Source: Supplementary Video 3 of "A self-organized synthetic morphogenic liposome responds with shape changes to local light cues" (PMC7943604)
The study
The authors build cell-sized liposomes (no living cells) enclosing a microtubule aster, grown from purified human KE-37 centrosomes and pig brain tubulin, plus a signalling system. In it, 488 nm light makes membrane-anchored C2-iLID bind the kinase SspB-AuroraB. The kinase phosphorylates stathmin, a tubulin-sequestering protein; the phosphatase PPλ reverses this. They test how signalling and microtubules affect each other and liposome shape.

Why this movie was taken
It tests the full system in a liposome with a rigid membrane (iso-osmotic), before, during and after 488 nm irradiation of the whole liposome. Confocal time-lapse, single panel: Alexa647-tubulin in inverted green (darker means more tubulin), overlaid with Alexa488-SspB-AuroraB translocation to the membrane in blue. The printed clock runs from -100 s to 660 s over 39 frames (about 20 s apart); 0 s is presumably light onset, and the time of light-off is not stated here. The scale bar is probably 10 µm, as in the figures.

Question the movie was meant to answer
Does global blue light affect the kinase signal at the membrane, the aster, the centrosome position or the liposome outline, and does anything change once the light is off?

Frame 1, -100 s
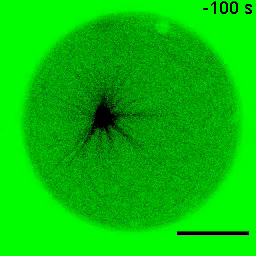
This liposome is a cell-sized model of how a surface signal can steer a cytoskeleton. A purified centrosome nucleates microtubules, which grow outward by adding tubulin from the enclosed pool. Stathmin holds part of that pool back by binding tubulin dimers. Blue light should make membrane-anchored C2-iLID capture SspB-AuroraB, concentrating the kinase at the membrane. There it can phosphorylate stathmin and free tubulin for growth, while PPλ in the lumen removes the phosphates. The experiment asks whether switching this on everywhere enlarges the aster, moves the centrosome or pushes out a membrane kept taut by iso-osmotic conditions.

Before light, the system appears to be at rest, with a small aster. Tubulin is densest at the centrosome, which sits about 4 µm off-centre in a liposome about 30 µm wide, if the bar is 10 µm. A few fibres, probably bundles, extend up to roughly 10 µm and fade before clearly reaching the membrane, although some may leave the focal plane. Much tubulin remains diffuse in the lumen, consistent with stathmin sequestration, though this signal cannot distinguish bound from free dimers. AuroraB gives no signal at the membrane or in the lumen, so its label is probably not being excited and the kinase's dark position cannot be read. The round outline shows no microtubule-driven deformation. A pale spot near the membrane excludes tubulin, probably a small vesicle or lipid inclusion.

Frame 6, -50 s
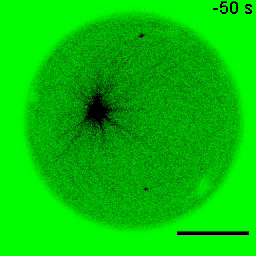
Still without light, the aster fluctuates around a small, sparse state. Its rays change faster than tubulin addition can explain: one reached about 17 µm, close to the far membrane, at -80 s, yet only short rays remain visible on that side now. Purified-tubulin microtubules usually grow a few micrometres per minute, so most of this is probably rays bending or pivoting through the focal plane, although catastrophe could shorten some quickly. The earlier impression that rays stop near 10 µm, well short of the membrane, was therefore a single-plane underestimate.

The centrosome has drifted roughly 1.5 µm further off-centre, perhaps by thermal motion or weak, uneven pushing. The taut membrane stays round, and no AuroraB rim has appeared. Tubulin-excluding inclusions move along the periphery, and two tubulin-rich specks, probably small aggregates, have entered the plane. This sets the baseline: a later change must exceed this flicker to count as a light response.

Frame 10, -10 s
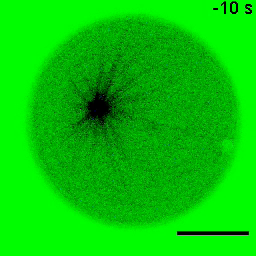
The aster is still at rest in the dark, and this interval shows that the whole structure, not only its rays, moves through the optical section. At -30 s the dense tubulin core faded to a loose star, then was back at full density 10 s later. A centrosome cannot lose and rebuild its microtubules that fast, so it probably bobbed along the viewing axis, or the liposome itself shifted.

One ray, about 14 µm long, lay in plane at -40 and -30 s, ending a few micrometres short of the membrane, and had largely faded by -20 s while a fan of other rays appeared on neighbouring bearings. This supports pivoting over rapid regrowth.

The centrosome stays about 5 µm off-centre in this plane, so its earlier lateral drift has not continued. The outline remains round; its diameter shrinks about 3%, probably because the section now lies farther from the equator. If so, the core has also moved along the viewing axis and its true distance from the centre is greater than 5 µm. AuroraB still gives no signal anywhere, lumen included, so these frames cannot tell whether any kinase is bound before light.

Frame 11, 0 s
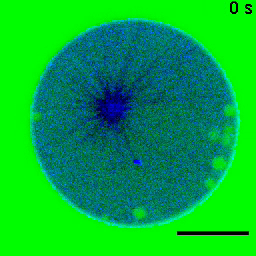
The kinase becomes visible as light begins, because the 488 nm light that activates iLID also excites the Alexa488 on SspB-AuroraB. AuroraB fills the lumen and already forms a thin, continuous rim at the membrane, about 1.4 times the lumen signal. Diffusion could carry it there within seconds, so the rim is probably early capture by C2-iLID, though some dark-state binding could contribute.

AuroraB also appears slightly enriched at the aster core, and a compact speck dense in both tubulin and kinase is probably a co-aggregate. The peripheral inclusions exclude both proteins.

The aster core lies a little over 1 µm nearer the centre and looks looser, while the rays remain faint. That is too early to credit to stathmin phosphorylation, and resembles the earlier shifts through the section. The tubulin signal also jumps throughout the lumen in this single frame, which must be a change in imaging or display, so aster density before and after light onset cannot be compared directly. The membrane remains round.

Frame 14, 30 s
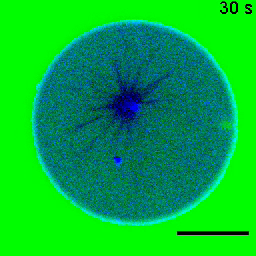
The membrane fills with kinase within the first 10 s and then holds. With 488 nm light on, C2-iLID captures SspB-AuroraB, and the rim rises from about 1.4 to 1.9 times the lumen signal between 0 and 10 s, then stays level at 20 and 30 s. The band is complete and nearly even, as global irradiation should produce. The lumen barely dims, so the membrane holds only part of the kinase. The fast rise supports light-driven capture over dark-state binding alone; in sibling liposomes sampled every 4 s, the rim likewise fills within about 8 s. Diffusion across the lumen takes a similar time, so it and iLID activation or binding could each set the pace.

The aster shows no clear response yet. Its rays reach about 7 to 11 µm and change bearing between frames, still within the dark flicker. Stathmin phosphorylation may have begun, but freed tubulin would need time to build polymer. The core has moved about 2 µm sideways, ending roughly 1 µm nearer the centre, also within its earlier wandering. AuroraB forms an off-centre patch on the core at 10 and 30 s that is faint at 20 s, perhaps centrosome-bound kinase or a co-aggregate passing in and out of the plane. The taut membrane stays round.

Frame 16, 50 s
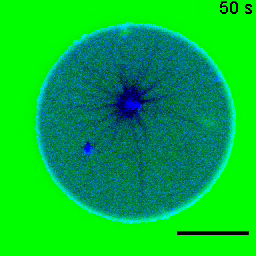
Kinase recruitment has reached a plateau: the AuroraB rim stays continuous and nearly even at about 1.8 to 1.9 times the lumen signal, the level it reached early in the light, as expected if C2-iLID capture balances release.

The aster still shows no clear growth. Faint rays now extend about 10 to 12 µm on bearings where none stood out before, while the long ray on the opposite side has faded. This reshuffling stays within the dark flicker, so any tubulin freed by stathmin phosphorylation has not visibly enlarged the aster. The core remains about 3 µm off-centre in this plane.

The AuroraB patch stays on the same side of the core throughout, so it is probably attached. By contrast, the co-aggregate speck disappears and one reappears about 4.5 µm away, consistent with free diffusion through the plane, if it is the same speck. The outline remains round; its roughly 3% smaller diameter probably reflects sectioning farther from the equator rather than membrane contraction.

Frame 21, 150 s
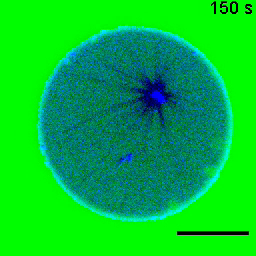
The aster now drifts steadily off-centre while kinase recruitment holds. Over 100 s the core moves about 3.5 µm in one direction, ending roughly 5 µm from the centre of the section. That is more persistent than its earlier wandering, but in this plane no further out than it sat in the dark. From 80 s, the longest faint rays, about 11 to 14 µm, mostly trail behind the drift, and those ahead shorten. Trailing microtubules might push against the far membrane, but that side simply has more room, and none clearly buckles there. The dense part of the aster has not enlarged, so freed tubulin has still not visibly become extra polymer.

The AuroraB patch travels with the core and changes orientation, supporting firm attachment and some aster rotation.

The rim stays complete and looks slightly thicker, and the round outline loses another 2 to 3% in diameter. A section sliding off the equator would explain both, though slight water loss is possible. If the liposome has kept its size, this section lies about 6 µm from the equator. The core would then be nearly 8 µm from the true centre, further than in the dark, with much of the displacement along the viewing axis.

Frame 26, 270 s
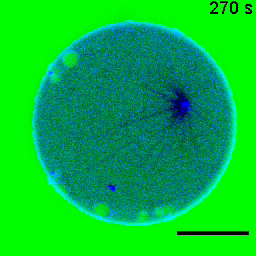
The aster's offset within the section now exceeds its dark range, but much of this may be rotation into view. From 150 to 270 s, the core's distance from the section's centre rises almost steadily from about 5 to 7 µm, while the clearest dark-phase excursion was about 5 µm. Over the same interval the round outline narrows very slightly, then regains about 5% in diameter by 270 s. That recovery favours changing section height over the water loss I considered earlier. If the liposome keeps its size, the core approaches the equator as it moves sideways, and stays roughly 8 µm from the true centre throughout.

Up to 240 s, rays of about 7 to 12 µm extend backward and sideways, some gently curved. By 270 s, the aster is lopsided, with faint rays fanning into the roomy lumen and few visible toward the near membrane. Microtubules pushing on the far wall could hold an aster off-centre, and freed tubulin could promote this through longer rays. However, no ray clearly braces there, and the dense aster looks smaller, not larger: tubulin close to the core stands out about a third less at 270 s than at 150 s. Tilting, focus or bleaching could explain that, so real shrinkage is unproven, but growth is not supported.

AuroraB stays on the core and around the membrane, so recruitment persists.

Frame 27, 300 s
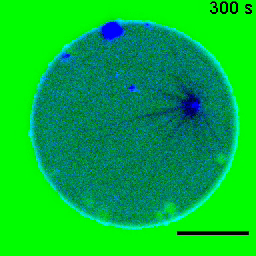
The aster keeps moving toward one side of the membrane within this plane. In 30 s its core goes from about 7 to a little over 8 µm off-centre, leaving roughly 6 µm to the near membrane in the section. The section widens by about 2 to 3% as it does so, as expected if the core is also approaching the equator, so its true distance from the centre may have changed by less than 1 µm. AuroraB stays attached to the core. A clear ray, probably a bundle, trails 8 to 10 µm into the roomy lumen, with shorter, faint rays on other sides. This lopsidedness would suit pushing from behind, but the ray fades well short of the far wall, and the dense aster remains small. Passive drift or rotation therefore remains possible.

A compact body about 3 µm across, saturated for AuroraB and rich in tubulin, now sits against the membrane, and several smaller specks share this composition. It is probably a protein aggregate or packed vesicle carried into the plane, since so large a body is unlikely to have assembled this quickly. Tubulin-excluding inclusions left the same region, supporting exchange through the section. The AuroraB rim persists and the membrane remains round, with no bulge ahead of the aster.

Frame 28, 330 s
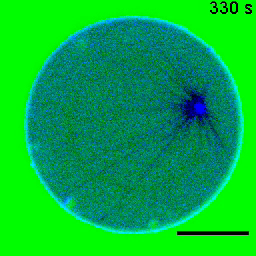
The aster's outward drift has nearly stalled. Its core is about 9 µm off-centre, little more than before, still roughly 6 µm from the nearest membrane. The outline has widened another 4 to 5%, slightly past its starting width, so this section probably passes close to the equator and 9 µm is near the true offset. With that size as a guide, the core has probably lain 8 to 9 µm from the centre since about 150 s, which makes a large outward push during the later light period unlikely.

The trailing bundle has faded, and a clear ray now runs obliquely about 7 to 8 µm toward the near side, fading within about 2 µm of the membrane. Other rays, the longest about 12 µm and very faint, reach into the roomy lumen. Rays facing the near wall weaken the case for one-sided pushing from behind and could even resist further drift, though none visibly bends against the membrane.

The core looks denser, and its AuroraB patch larger and brighter, so the aster is probably better centred in the focal plane. Its recovery shows that part of the thinning at 270 and 300 s was focus, but it is still no denser than at 150 s, so growth is not evident. The large AuroraB-rich body and specks have vanished from the plane, fitting movement through the section better than dissolution. The kinase rim persists, and the membrane stays round.

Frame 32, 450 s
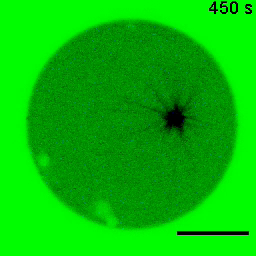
Light appears to have ended, and the aster leaves the mid-plane. By 420 s, AuroraB signal vanishes from membrane, lumen and core together, which fits loss of 488 nm excitation. Release should follow as iLID reverts in the dark, but can no longer be seen. At 390 s the rim is already about a tenth weaker relative to the lumen than at 360 s. C2-iLID may be releasing kinase, but the tubulin signal and image noise shift in the same frame, so a change in imaging explains it equally well.

The core holds about 9 µm off-centre through 390 s. At 420 s it becomes a loose star while the section is still near its widest, so the core has probably left the equatorial plane; fading and returning within 30 s is too quick for disassembly and rebuilding. At 450 s it is dense again, about 6 µm off-centre, in a section about 4% narrower. If the liposome keeps its size, that section lies roughly 4.5 µm from the equator and the core is still 7 to 8 µm from the true centre. Most of the apparent return is then travel along the viewing axis, with perhaps 1 to 1.5 µm of real approach. PPλ letting stathmin recapture tubulin could contribute, but rays still reach about 9 µm, without clear shortening.

An AuroraB-rich body reappears at the membrane near where the large one lay at 300 s, now smaller in section. The membrane stays round.

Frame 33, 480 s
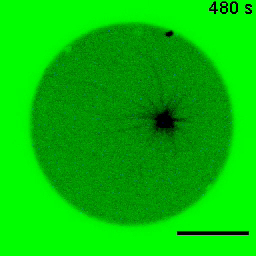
The aster continues inward across the section in the dark, but probably not toward the liposome's true centre. Its core is now about 4.5 µm off-centre, down from 6 µm, while the round outline narrows another 3%. If the liposome has kept its size, the section now lies about 6 µm from the equator and the core is still about 7.5 µm from the centre, much as at 450 s. The aster is therefore probably swinging around the inside of the liposome at nearly constant depth beneath the membrane.

The dense core keeps its size, and faint rays still reach about 8 to 9 µm into the roomy lumen. PPλ dephosphorylating stathmin should favour tubulin recapture, but polymer loss is not evident.

A similar fan was present during the outward movement, which weakens the idea that those rays alone pushed the aster. The clear ray toward the near wall ends about 6 µm short of it, so no visible contact explains the movement either. Passive drift, liposome rotation or microtubules outside the plane remain possible.

A tubulin-dense speck about 1 µm across, probably an aggregate, has entered the plane at the membrane. Kinase release remains unreadable without excitation.

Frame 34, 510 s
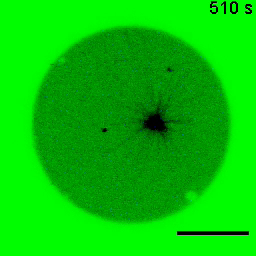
The aster keeps approaching the centre of the section in the dark: its core is now about 3.3 µm off-centre, down from 4.5 µm. The outline stays round and narrows another 3%, so the section again lies farther from the equator, about 7 µm if the liposome has kept its size. The core's true distance from the centre would then still be about 7.5 µm, so this remains a swing beneath the membrane, not recentring.

The faint fan into the roomy lumen has largely faded, leaving clear rays of about 4 to 5 µm and only traces to 6 or 7 µm. Stathmin recapturing tubulin after PPλ dephosphorylation would shorten microtubules this way. However, the dense core has not shrunk and looks slightly broader and more angular, so rays tilting out of plane, with some aster rotation, explain the change equally well.

The tubulin-rich speck at the membrane is gone, and two smaller ones lie free in the lumen, probably aggregates diffusing through the section. A tubulin-excluding inclusion has returned to the periphery.

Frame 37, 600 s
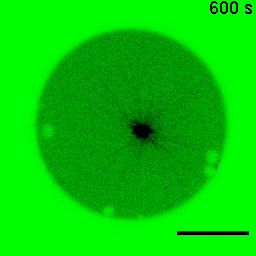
The aster nears the middle of the section in the dark, while probably remaining well off-centre in depth. Its core holds about 3.3 µm off-centre until 540 s, then reaches about 1.8 µm by 600 s. The round outline narrows another 3%, placing the section more than 7 µm from the equator if the liposome has kept its size. The core would then still be nearly 8 µm from the true centre, now displaced mainly along the viewing axis.

The rays do not show net shortening: one extends about 8 µm at 540 s, and faint rays still reach 5 to 9 µm at 600 s. The reduction at 510 s was therefore mostly rays leaving the plane. The core now looks slightly smaller and flatter, which rotation, tilting or some tubulin loss to stathmin could produce. Modelling suggests that microtubule pushing alone can centre a centrosome in a small cell (PMC7348834), but no ray clearly braces against this membrane and true centring is not shown.

Several tubulin-excluding inclusions reappear at the periphery as specks come and go, fitting objects moving through a section near the top or bottom of the liposome.

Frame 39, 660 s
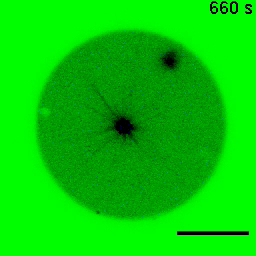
The aster crosses the middle of the section and drifts on past it. Its core passes within about 0.6 µm of the section's centre at 630 s, then lies roughly 1 µm beyond it by 660 s. The section is still about 13% narrower than its widest, so if the liposome kept its size the core is nearly 8 µm from the true centre, close beneath one pole. The crossing is then a sideways drift over that pole, small enough for diffusion, and not centring.

Microtubules show no clear loss since 450 s: the core is round again, so its flatter look at 600 s was probably orientation. One straight ray extends about 7 µm, with fainter ones to 6 µm. The movement therefore comes without visible depolymerisation by recaptured tubulin.

A second tubulin-dense body, fuzzy and slightly spiky, appears about 3 µm from the membrane, too abruptly for new assembly. It is probably an aggregate or a second, slightly defocused aster entering the plane; the large body at 300 s may have been the same object.

The membrane stays round and its section width is unchanged. Across the movie, light clearly recruits AuroraB. The aster's lateral excursion matches the light in timing, but the changing section width suggests much of it was movement around the inside of the liposome, in and out of the viewing axis.

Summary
This liposome links a light-controlled kinase to a centrosomal microtubule aster. Light makes membrane-bound C2-iLID capture SspB-AuroraB. Phosphorylation of stathmin by the kinase should free tubulin for growth, and PPλ should reverse this. In the dark (-100 to -10 s), the aster was sparse and wandered up to about 5 µm off-centre, its rays flickering in and out of the plane. AuroraB became visible at 0 s, already as a thin complete rim, and reached a plateau by 10 to 20 s. From about 50 to 330 s, the core moved in the section from about 3 to 9 µm off-centre without visible growth; its dense part looked smaller from about 180 s and only partly recovered at 330 s. All AuroraB signal disappeared by 420 s, suggesting that light ended shortly before. The core then crossed back, passing within about 0.6 µm of the section's centre at 630 s. However, the section's width changed at the same time, so much of this out-and-back path was probably travel in depth. The aster kept its rays, and the membrane stayed round throughout.

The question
The movie answers this partly. Global light clearly brings AuroraB to the membrane evenly, within about 10 s, and the rim persists to 360 s. The outline stays round (-100, 270, 660 s), so no microtubule-driven deformation is visible. Aster growth is not evident; rays change as much in the dark as in light. The centrosome's in-plane excursion follows light and dark (270, 330, 480, 630 s), but it neither proves a light response nor shows true recentring. Kinase release after light is unresolved: the rim is slightly weaker at 390 s, but the imaging changed in that frame, and afterwards the label is probably no longer excited.

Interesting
1. The section width falls from about 30 to 27 µm by 210 s, recovers to 31 µm by 360 s, and falls again to 26.5 µm by 660 s. This reversal makes water loss unlikely and points to changing section height. If the liposome kept its size, the core lay about 5 to 7 µm from the true centre up to 50 s, 8 to 9 µm from about 120 to 390 s, and 7.5 to 8 µm after 450 s. The displacement began in the dark and mostly persisted; the aster swung around beneath the membrane more than it moved out and back. This is an inference from one plane: Z-stacks with a membrane dye would decide.

2. AuroraB sits as an off-centre patch on the core and travels with it (30 to 330 s). It could be centrosome-bound kinase, phosphorylating stathmin away from the membrane, or a co-aggregate. Attachment is likely, its function unknown. Labelled SspB without AuroraB, FRAP and a stathmin-phosphorylation sensor would test this.

3. A second tubulin-dense, fuzzy body appears by 660 s. A second aster would compete for tubulin and space, and could affect positioning; an aggregate is equally plausible. A centrosome marker with three-dimensional imaging would distinguish them.

